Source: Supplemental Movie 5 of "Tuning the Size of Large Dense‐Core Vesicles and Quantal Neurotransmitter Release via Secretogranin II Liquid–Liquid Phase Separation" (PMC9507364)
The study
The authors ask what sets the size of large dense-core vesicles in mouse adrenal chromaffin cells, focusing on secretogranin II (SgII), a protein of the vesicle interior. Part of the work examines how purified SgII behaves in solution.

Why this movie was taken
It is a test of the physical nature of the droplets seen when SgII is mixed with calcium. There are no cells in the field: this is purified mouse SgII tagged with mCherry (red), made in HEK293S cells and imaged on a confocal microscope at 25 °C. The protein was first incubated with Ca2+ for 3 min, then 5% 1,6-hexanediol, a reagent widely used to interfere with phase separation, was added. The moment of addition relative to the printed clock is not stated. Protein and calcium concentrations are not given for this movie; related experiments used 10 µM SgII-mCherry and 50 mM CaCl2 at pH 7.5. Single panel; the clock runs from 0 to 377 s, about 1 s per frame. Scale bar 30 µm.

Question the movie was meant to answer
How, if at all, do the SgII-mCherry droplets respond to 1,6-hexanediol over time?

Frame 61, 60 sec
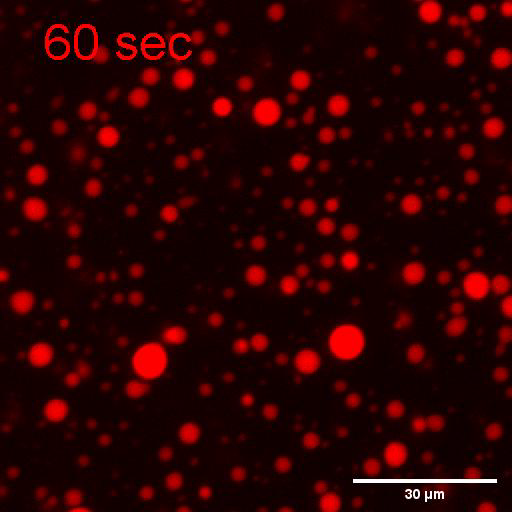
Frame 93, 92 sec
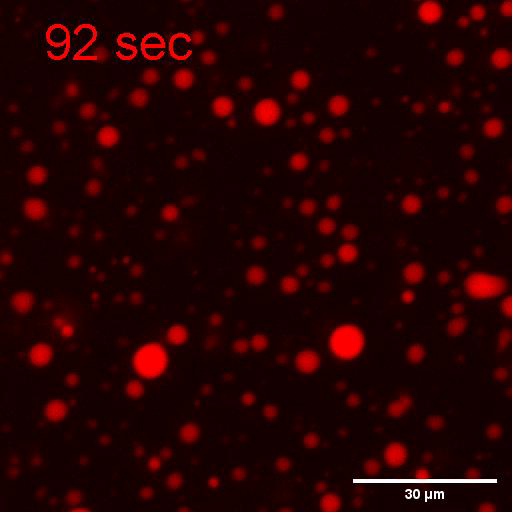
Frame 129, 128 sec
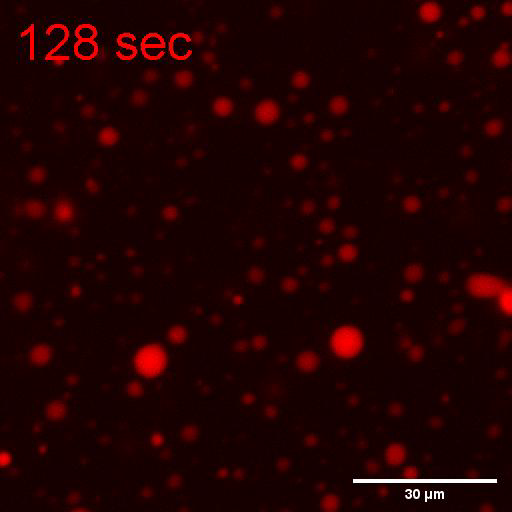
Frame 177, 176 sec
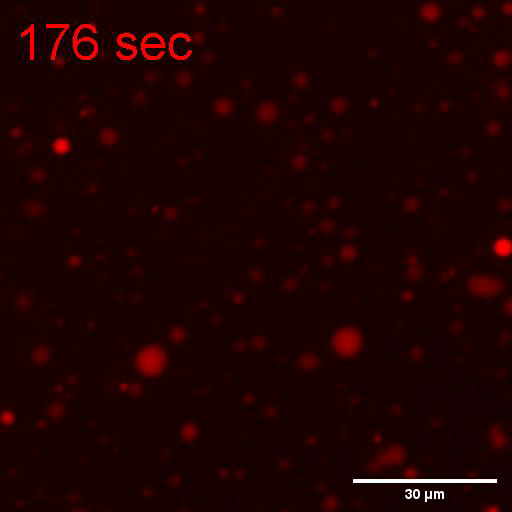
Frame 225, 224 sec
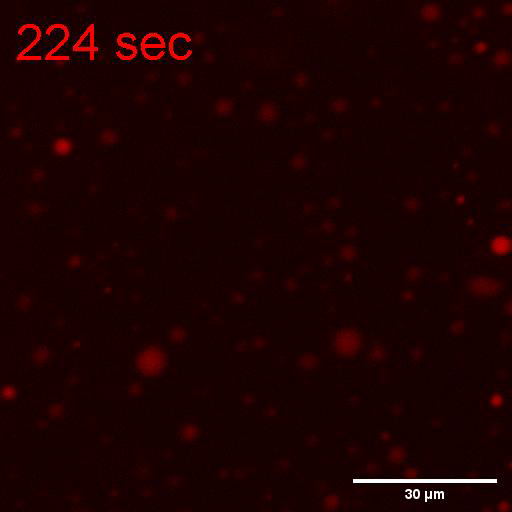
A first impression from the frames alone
Settled droplets mostly fade in place instead of shrinking as a dense phase of fixed composition. Seen: once out of saturation, the two largest droplets lose most of their signal, while their half-brightness width falls only from about 6 to about 5 µm and then stays nearly constant (notes 5-7, 10). Established: a simple condensate dissolving at its surface keeps roughly the same internal concentration while its radius shrinks. Inference: SgII density may fall throughout the droplet as hexanediol enters and loosens it (a swollen or shifting dense phase). Alternatives are bleaching of an intact droplet, or flattening on the glass until it is thinner than the optical section. Each has a different meaning for 'dissolution', so width and brightness should be reported separately.

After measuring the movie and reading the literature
Two large protein droplets fade more than shrink
After hexanediol was added to purified secretogranin II droplets, the two largest droplets lost more than four-fifths of their brightness while becoming only about an eighth narrower, so they did not simply erode from the outside at constant density, but one optical plane cannot show whether the protein thinned out inside, the droplets flattened on the glass, or bleaching or focus contributed.

The needed test is missing: no z-stack, bright field, focus record or matched light dose accompanies the hexanediol movie, so the cause of the fade stays inferred.

A condensate that dissolves only at its edge should shrink while keeping its internal brightness. In the two largest secretogranin II droplets (2 of 2) brightness falls 83-88% from 150 to 306 s while width falls 11-15%. Before about 140 s both are clipped, which creates much of their apparent early narrowing. A simulated 3 µm-radius sphere eroding at constant density would fall below half its width, so free erosion is unlikely for these two.

The wider claim is weaker. Among smaller stationary droplets, width first falls by about a quarter, then holds to 270 s as amplitude drops to a quarter; 29 of the 30 widest residents keep 0.89-1.05 of their width at 254 s. But many are only 2-3 µm wide and optical blur could hold that width. Smaller droplets also fade faster in three of six time windows, one late arrival narrows to 0.76, and an elongated pair loses almost half its area. These count against pure fading in place.

Bleaching alone fits poorly: untreated droplets in Movie 3 keep 0.96 of their brightness, and background in the treated movie rises by about 9.5 levels before declining. Laser power is unknown, so bleaching may contribute. All signals dim together after about 300 s, so focus drift may too.

In Movie 7, where SgIII disperses droplets, median brightness halves in two seconds at width 0.97, and the largest droplet becomes a ring. Loss from the interior is thus possible for this protein. Yet a pinned droplet thinning on glass would look nearly the same. The one elongated pair stayed at aspect about 1.5 until 320 s, whereas two of two measured untreated fusions rounded in 21-44 s; an unmeasured elongated object also persists untreated. I give density loss 0.40 and pinned flattening 0.32.

The paper plots fluorescence only (Fig. 4F, half-time 32 s) and calls this dissolution. The nearest paper opened, PMC11733949, already describes network swelling before dissolution, and hexanediol is known to solvate and expand protein chains. What is left is a new case of a known kind, with a practical point: report droplet size and brightness separately.

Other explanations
1. Pinned flattening on the glass at constant density, about 0.32. For: simulated pinned caps keep their width; elongated pair keeps its aspect (1 case); newly settled droplets are brighter than residents of similar width. Against: pair area falls from 26.2 to 14.8 µm², N2 narrows to 0.76; Movie 7 fades within 2 s at fixed width. An untreated elongated dim object also persists in Movie 3 (frames 110-150, seen in a check, not measured), so arrested shape may not need hexanediol. Not excluded.

2. Bleaching as the main cause, about 0.13. For: fixed outline, bright newcomers, fall of background after 220 s. Against: Movie 3 keeps 0.96, but laser power is not reported, so this is not a matched control; background first rises by about 9.5 levels (Movie 3 gaps 6.5-7.7 to 180 s, though 9.8 at 210 s); rates differ between droplets: at 200-250 s N1 0.0067 and N4 0.0082 against resident medians 0.011-0.014 per s. The resident elongated pair is also slow (0.0067, a check, there mislabelled N2), which weakens the newcomer-resident contrast.

3. Focus drift, about 0.12. For: droplets, newcomers and background all dim together after about 300 s. Against: newcomers settle in focus beside already dim residents at about 175-195 s; large droplets do not broaden.

4. Free surface erosion at constant density: about 0.03 as the main process in the two largest; open for small droplets.

5. Display saturation: explains much of the early apparent narrowing of the two largest, not the later fade.

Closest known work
NEAREST: PMC11733949 (opened in part): destabilized condensates show a network-swelling regime and a dissolution regime, compositions converging at the critical point. Same: density can fall without volume loss. Differs: salt, polymers and protamine/ATP, equilibrium volumes. Left as new: only a time course in two large SgII droplets under hexanediol, with the cause unproven.

PMC12365266 (opened in part): hexanediol solvates and expands FUS chains; dilute-phase measurements, no single droplets.

PMC9400878 (opened in part): droplets decay at about the same time with a volume-independent rate, but they shrink; the resemblance is limited, as size-independence holds here in only 2 of 6 windows.

PMC12084347 (opened in part): hexanediol and FUS, dispersed protein and droplet area. PMC11082165 (opened in part): dissolving BSA droplets move. PMC9526250 (opened in part): chromogranin condensates; no hexanediol-SgII result in the passages returned. PMC5600401 (abstract only): pinned constant-contact-radius evaporation, the template for rival 1.

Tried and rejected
- Half-maximum width of clipped droplets before 140 s: rejected; replaced by scaling on unclipped pixels.
- General size-independent decay: withdrawn. Three of six windows show smaller droplets fading faster.
- Extending the exclusion of erosion to all 72 droplets: withdrawn. Only 3 µm start radius and blur up to 0.7 µm were simulated, and fitted blur reaches about 1 µm in some models.
- Separating density from height by disc, hemisphere and parabola fits: all fit to 1-3%, not decisive.
- Bright late arrivals as proof of bleaching: flattening predicts them too.
- Movie 3 as a strict bleaching control: laser settings unknown.
- Ellipse position and the N2-N3 tracks in a check were wrong; redone in a check. Checks crashed.

